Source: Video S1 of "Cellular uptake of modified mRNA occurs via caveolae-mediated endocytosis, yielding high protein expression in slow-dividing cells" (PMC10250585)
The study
The authors deliver plasmid DNA or chemically modified mRNA, with lipid or polymer carriers, to cultured human mesenchymal stromal cells, dermal fibroblasts and osteoblasts, and examine how the complexes enter cells, where they go inside, and how much protein is made.

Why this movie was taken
It is the live-imaging part of the work on intracellular trafficking. Primary human osteoblasts in culture were given complexes of the lipid carrier 3DFect with mRNA encoding Metridia luciferase. Green: MFP488 dye attached to the mRNA, marking the complexes. Red: LysoTracker Deep Red, which stains acidic compartments such as lysosomes. Blue: Hoechst, nuclei. Green and red overlapping appear yellow. Single panel, fluorescence microscope with a 40x objective, 37°C and 5% CO2. The time-lapse lasts two hours; 20 frames, so roughly 6 min apart if evenly spaced. No clock or scale bar is visible in the two frames seen. The time since the complexes were added is not stated; no drug treatment is mentioned for this movie.

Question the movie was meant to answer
Where are the labelled complexes relative to the cells and their acidic compartments, and does this change over time?

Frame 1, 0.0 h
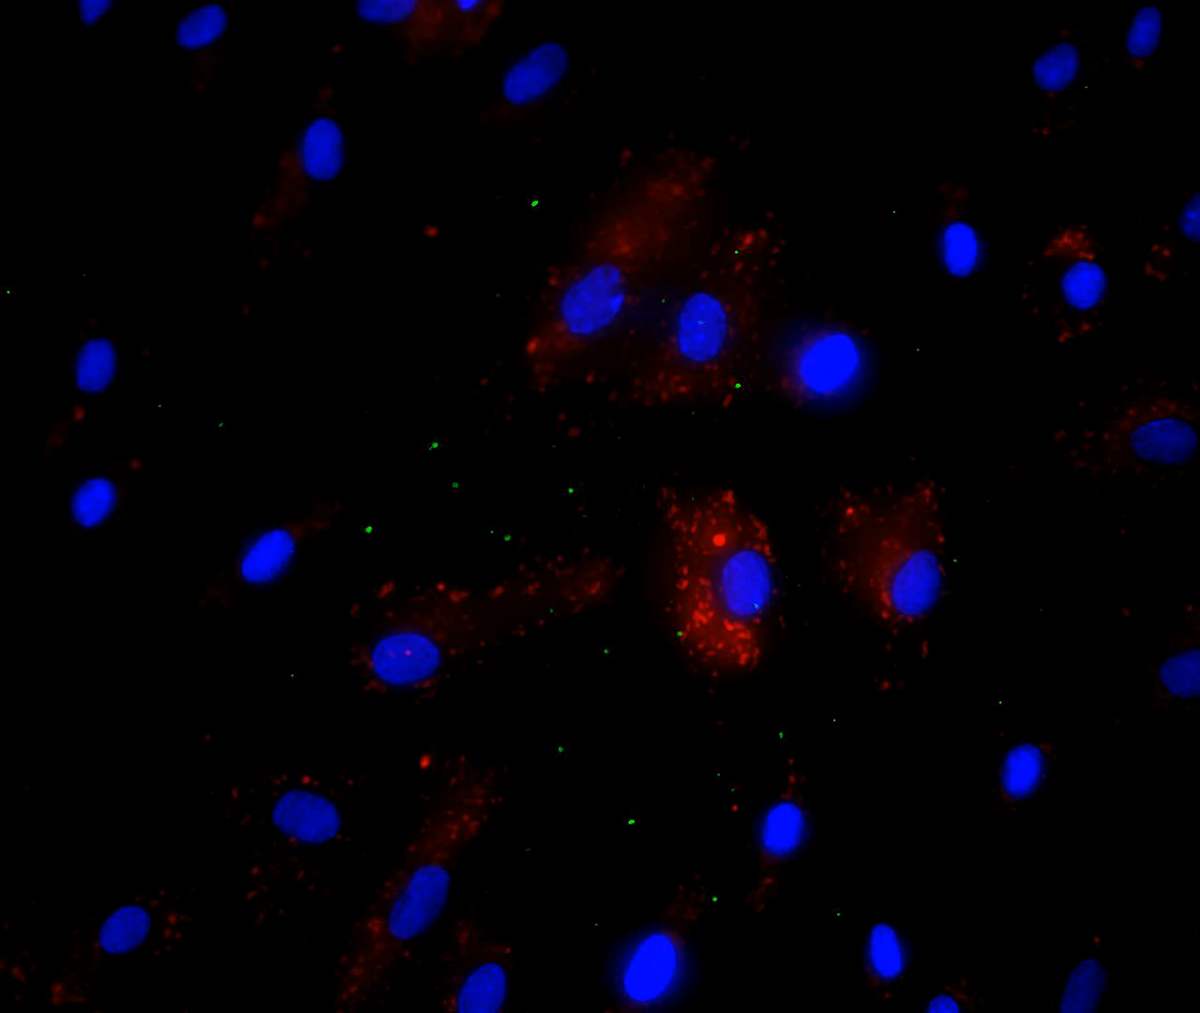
These primary osteoblasts are being offered mRNA packaged in lipid complexes, which must cross the plasma membrane and release their cargo into the cytosol before ribosomes can translate it. In other cells, such complexes bind the surface, enter by endocytosis and travel through endosomes that are acidified by proton pumps. Cargo that does not escape generally ends up in lysosomes and is degraded. LysoTracker accumulates in the acidic compartments, so its overlap with MFP488 would suggest that complexes have reached them, although MFP488 marks the dye and not necessarily intact, translatable mRNA.

At this point delivery looks early or sparse. The MFP488 complexes are few, small and separate, and many lie in the gaps between LysoTracker-stained cell bodies. Only a few lie over or beside cells, such as one at the edge of the most strongly stained osteoblast, and clear overlap with acidic vesicles is rare. Because the plasma membrane is unlabelled, some "gap" complexes may sit on thin, unseen cell margins, and those over nuclei may simply be above or below them.

The osteoblasts differ widely in acidic content: several spread cells hold many perinuclear vesicles, while cells with small, bright nuclei show little, probably because they are less spread or in poorer condition.

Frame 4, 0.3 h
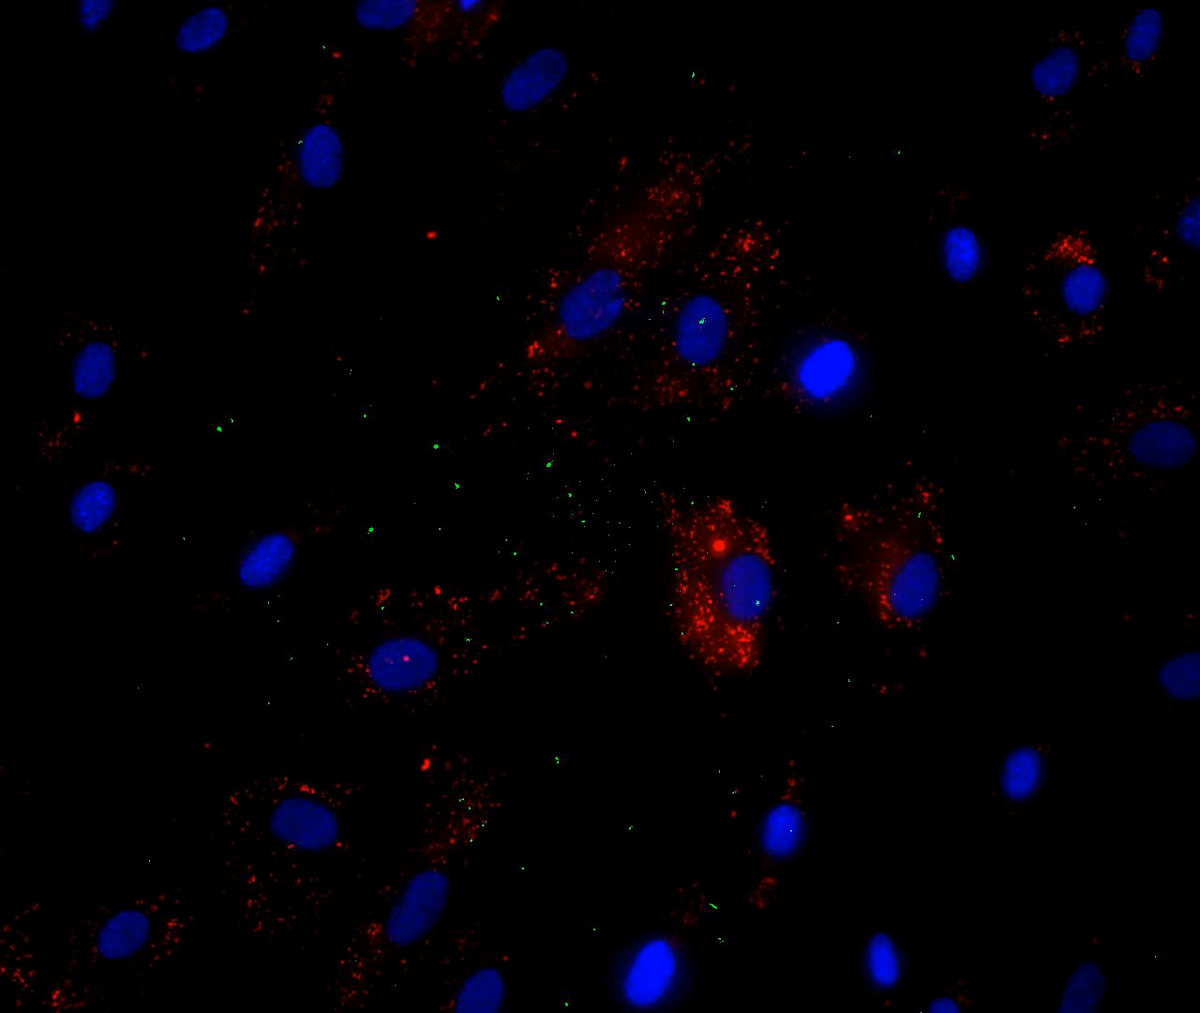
More complexes now lie on or very near the osteoblasts, consistent with complexes settling and sticking to the surface, the step before endocytosis. Most of the rise in MFP488 puncta comes within the first six minutes and later counts change little. Because the acidic vesicles also sharpen from haze into separate dots, refocusing probably accounts for part of both changes, so the sparse delivery and blurred vesicles noted at the start were partly a focal effect, and new lysosomes need not have formed.

Several complexes keep their places relative to the cells, including some over two nuclei and some in the gaps. They are therefore probably attached to membrane, unseen cell margins or the dish, while a bright one between cells disappears early, perhaps because it was loosely held. One new complex appears by 0.3 h at the nuclear edge of an elongated osteoblast, where none showed before; it has landed there or come into focus.

Around the elongated osteoblasts, complexes sit among acidic vesicles but mostly remain distinct from them. They may still be at the surface or in weakly acidic early endosomes; these images cannot separate the two.

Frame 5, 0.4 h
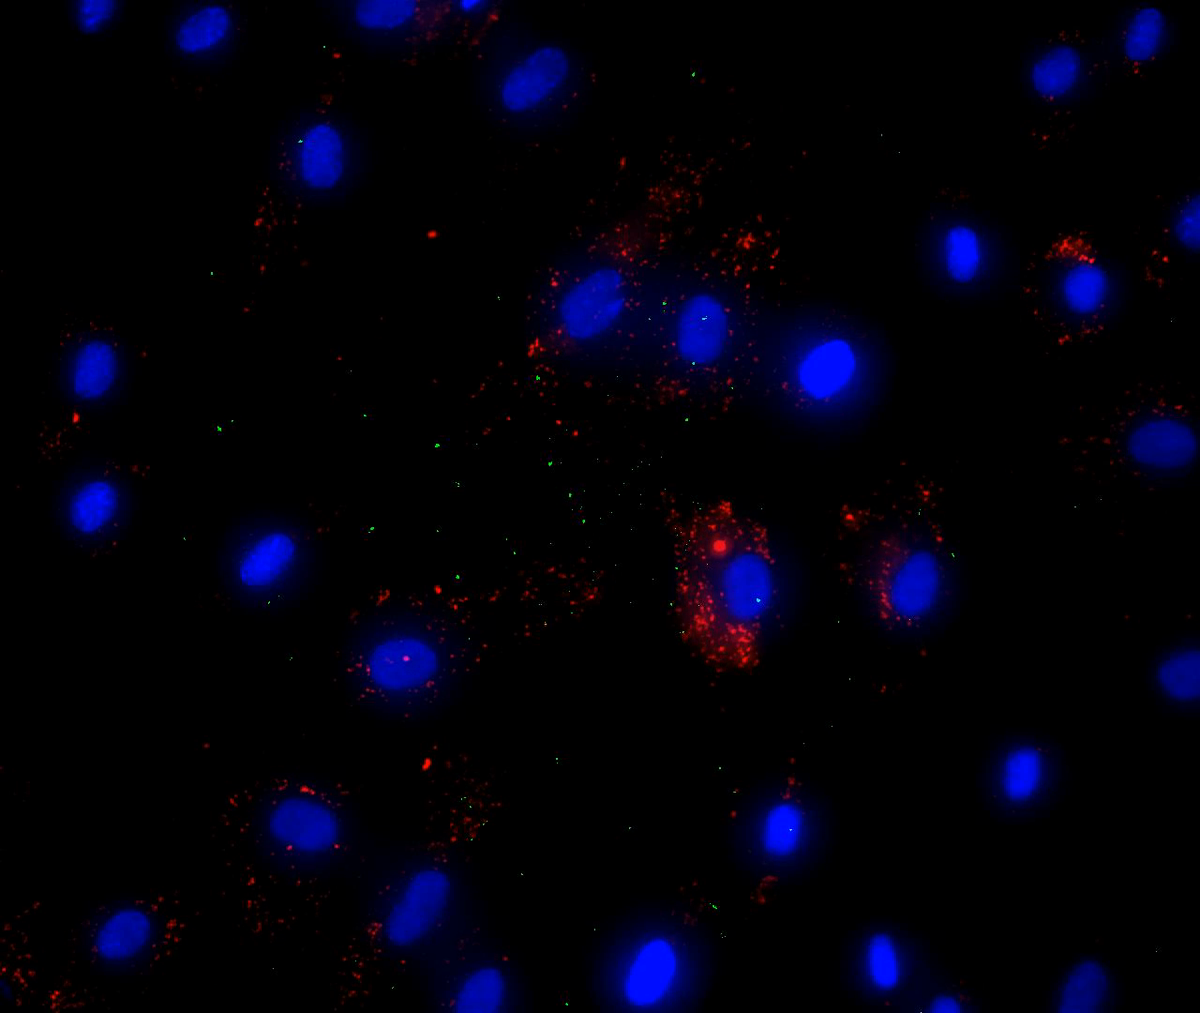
The osteoblasts still hold most complexes where they were, but the MFP488 signal is fading: complexes over two nuclei, around the strongly acidic osteoblast and in the gaps mostly keep their places, while many of the fixed ones become clearly dimmer and some drop out of sight. Fixed position supports attachment to membrane, unseen margins or the dish. Bleaching of the dye, loss of material or a small focal shift could each dim them. A few complexes seem more mobile: one now lies beside the acidic vesicles at the edge of a central osteoblast, and another appears near a lower cell's vesicles. They may have landed from the medium, shifted along a cell or come into focus; at this frame spacing I cannot tell whether motors carried them.

LysoTracker loses its diffuse haze in nearly every cell, yet the vesicles themselves stay as small and distinct as before, so lysosomes have probably not lost acidity. That also means blurred vesicles cannot explain the weaker complexes. The large acidic body beside one nucleus persists.

Complexes still rarely coincide with acidic vesicles, so there is no clear sign yet of cargo accumulating in lysosomes.

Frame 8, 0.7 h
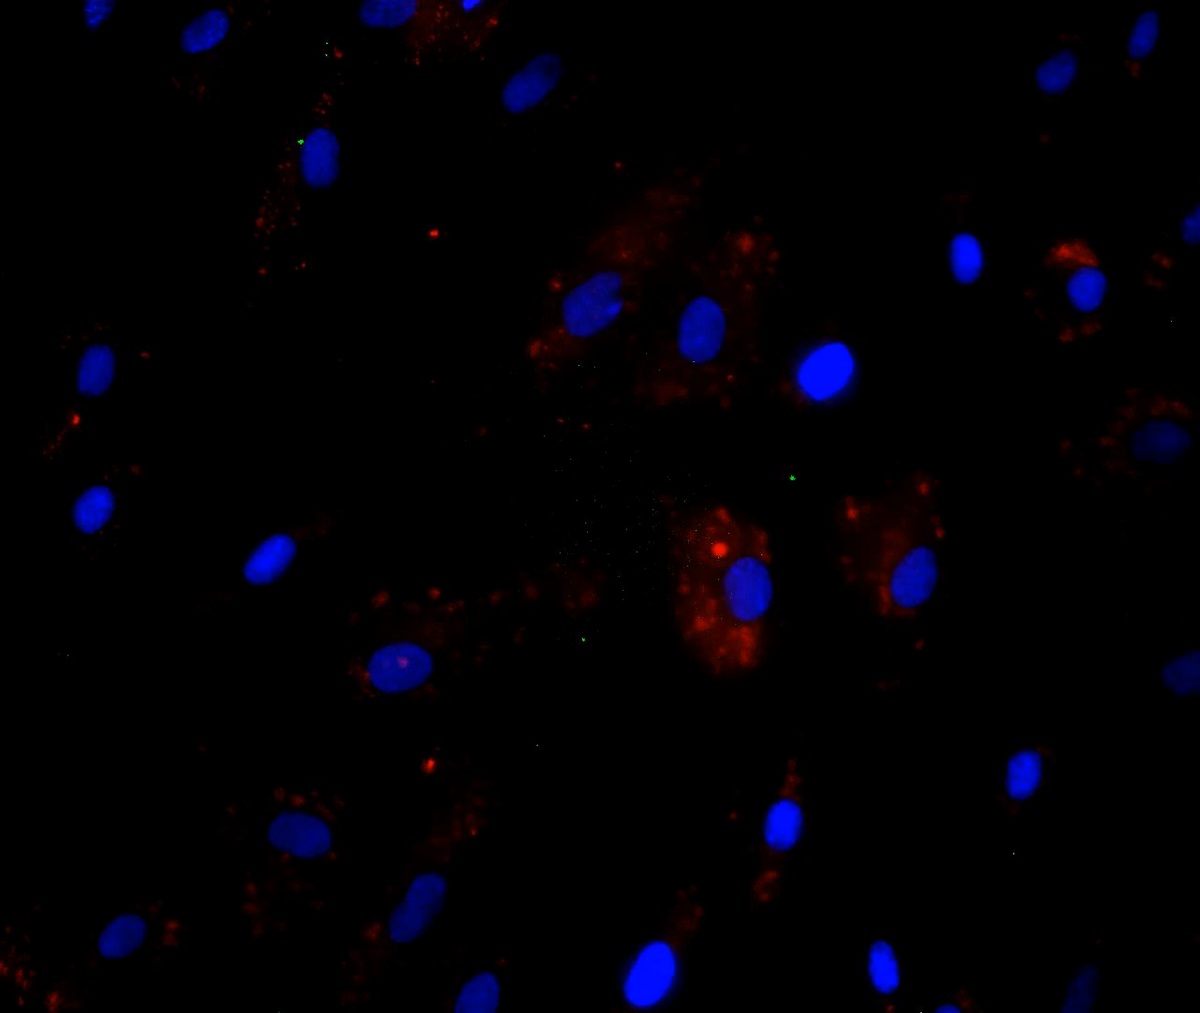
The osteoblasts show no clear advance in uptake, and the attached complexes fade in two stages. Between 0.4 and 0.5 h about half of those that had held their places since the first minutes drop out of sight, over cells and gaps alike, although acidic vesicles are still distinct, so gross defocus does not explain this part. Photobleaching, detachment or breakup of complexes, or a small focal shift could. LysoTracker brightens again by 0.6 h in nearly every cell, which supports the view that acidity had not been lost.

At 0.7 h almost all the remaining ones vanish together, including those still bright over two nuclei, while acidic vesicles blur and nuclear outlines sharpen. A focal shift toward mid-nucleus explains this second step better than mass uptake, degradation or dye quenching, and suggests that these complexes lie in a low plane near the dish. The complex at the elongated osteoblast's nuclear edge stays bright, so it may sit higher, on or within the cell. A bright newcomer in the gap near the most acidic osteoblast may be drifting in the medium or newly in focus.

No clear overlap with acidic vesicles appears, but with this blur its absence says little.

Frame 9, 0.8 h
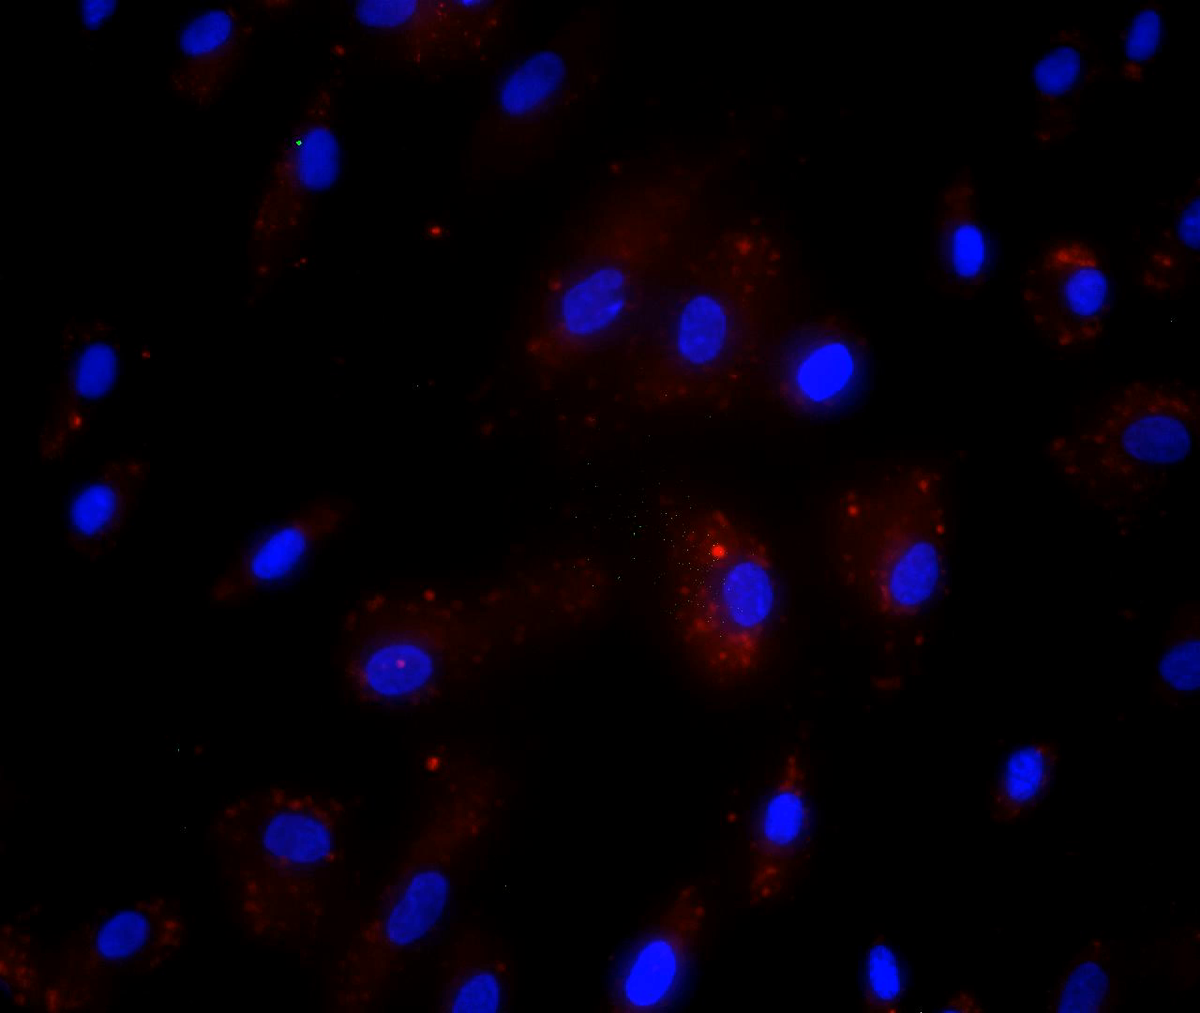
The osteoblasts show no clear step in uptake or trafficking, but the most acidic one starts to rearrange: its nucleus, stationary since the start, shifts away from the large acidic body. LysoTracker haze rises in nearly every cell at once, so another focus or exposure shift is likelier than a burst of acidification. The haze outlines narrow cell bodies around several small, bright nuclei, showing that these cells are spread spindles rather than bare nuclei.

Most MFP488 complexes remain missing. The acidic vesicles are still broad and blurred, about twice as wide as before 0.7 h, so the earlier plane has not returned and complexes near the dish could still be hidden by focus; detachment or loss of dye signal cannot be excluded. The bright newcomer between cells has gone, as expected for a complex drifting in the medium. The one beside the elongated osteoblast's nucleus stays at the nuclear edge, consistent with attachment or uptake, without clear LysoTracker overlap. The faint specks across the most acidic osteoblast extend into the gap beside it, so they are probably background rather than cargo reaching lysosomes.

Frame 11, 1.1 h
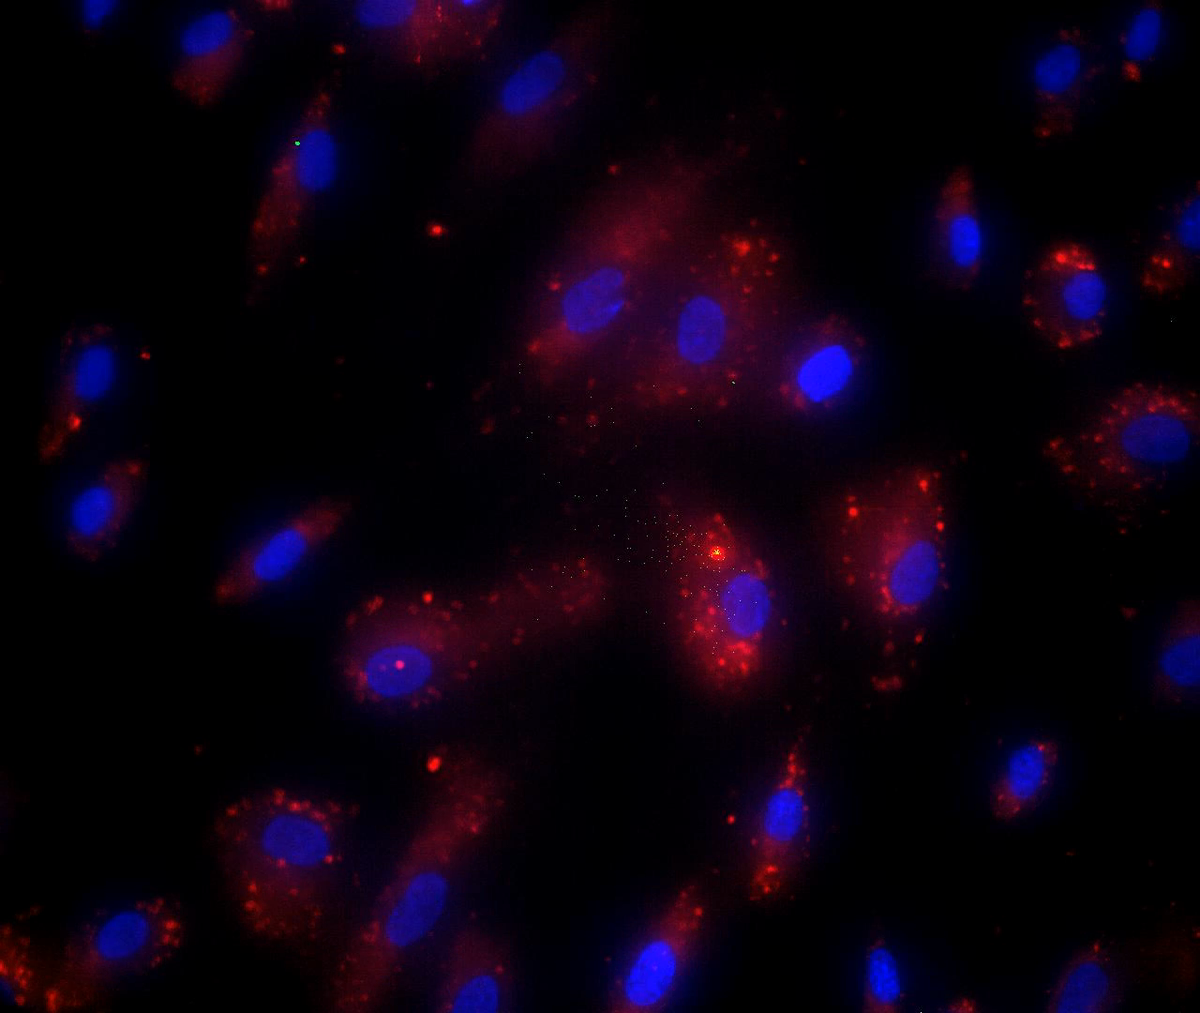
The most acidic osteoblast is repositioning its nucleus, a sign that these cells remain alive and mechanically active. The nucleus has now moved about a quarter of its own length since 0.7 h, while the large acidic body shifts far less, so the two separate. Pulling or pushing by the cytoskeleton, or cell contraction, could do this. A few other cells creep individually.

The large acidic body in this cell now has a core positive for both LysoTracker and MFP488, faint by 0.9 h and stronger by 1.1 h, possibly cargo in a lysosome. A bright acidic body beside another cell gains no MFP488, so a uniform increase in bleed-through is unlikely. However, fine specks around the core also cross the gap and are probably background, so the overlap is tentative.

LysoTracker brightens in nearly every cell, mostly in the last step, so focus or exposure explains this better than shared acidification. Vesicles stand out more but remain broader than before 0.7 h; the plane in which most complexes were seen has not returned. Their continued absence therefore cannot separate focus from detachment, uptake with dispersal, or bleaching. The complex beside the elongated osteoblast's nucleus persists, without obvious overlap.

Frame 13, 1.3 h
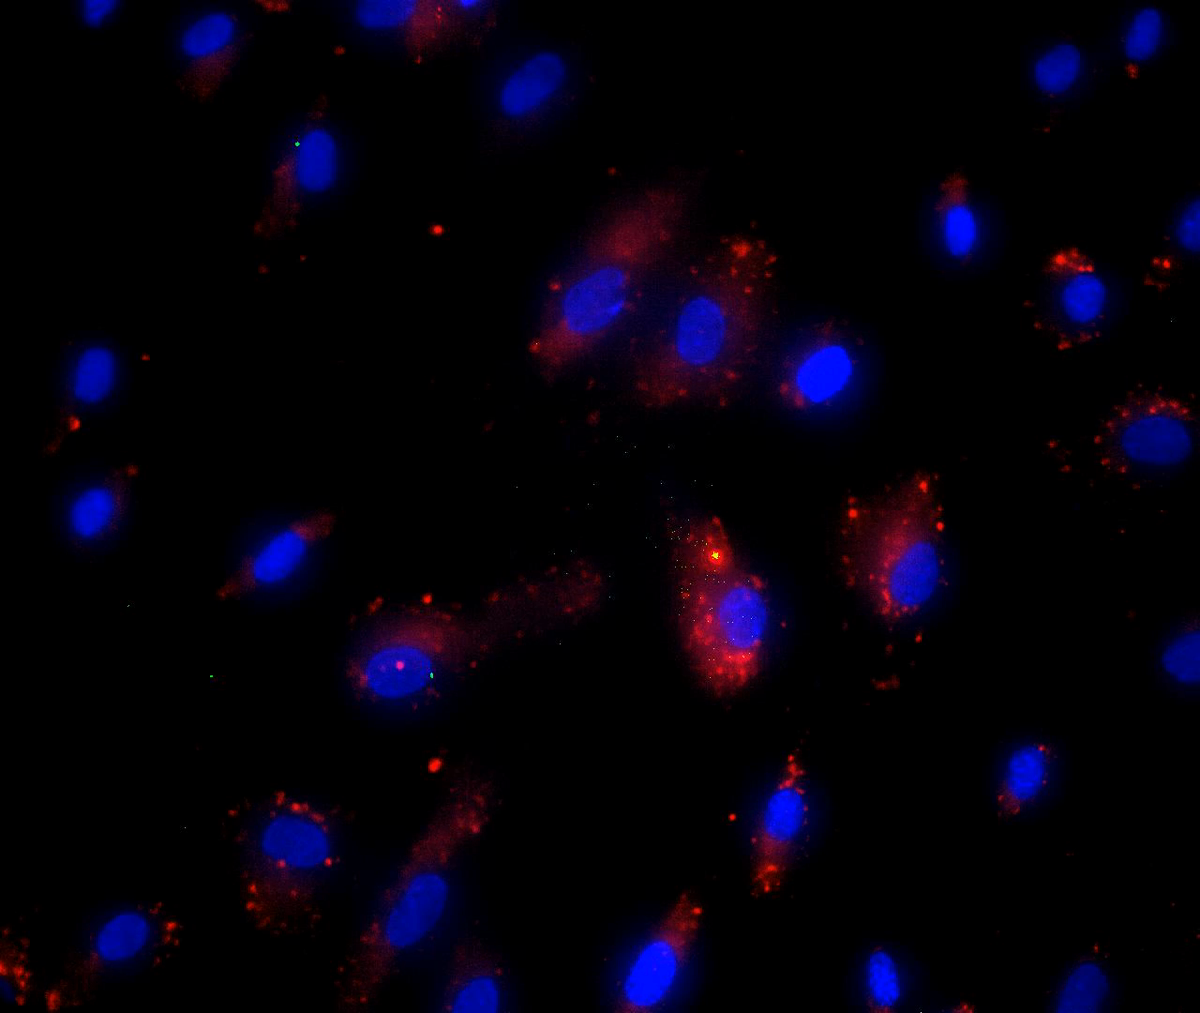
The most acidic osteoblast now gives the best candidate for cargo in an acidic compartment. MFP488 signal at the core of its large acidic body strengthens by about half between 1.1 and 1.2 h, then holds at 1.3 h, making a chance background speck unlikely. A comparably bright acidic body beside another cell shows no such gain. An endosome or lysosome holding complexes would look like this, but autofluorescent lysosomal material emerging as detection changes could too, and one body does not show that most cargo goes there. The fine specks across the nucleus and gap still look like background.

Elsewhere, a complex appears beside the long extension of a neighbouring osteoblast, then is gone; in the next frame, one lies at that cell's nuclear edge and another in a gap. I cannot tell whether these are the same particles. The complex beside the elongated osteoblast's nucleus stays put.

Cell bodies lose LysoTracker haze almost everywhere while nuclear halos widen, so focus or exposure probably changed rather than acidity. The most acidic cell's nucleus keeps moving away from its acidic body, now by more than a third of a nuclear length since 0.7 h, and another spindle cell's nucleus shifts independently, so these cells remain motile.

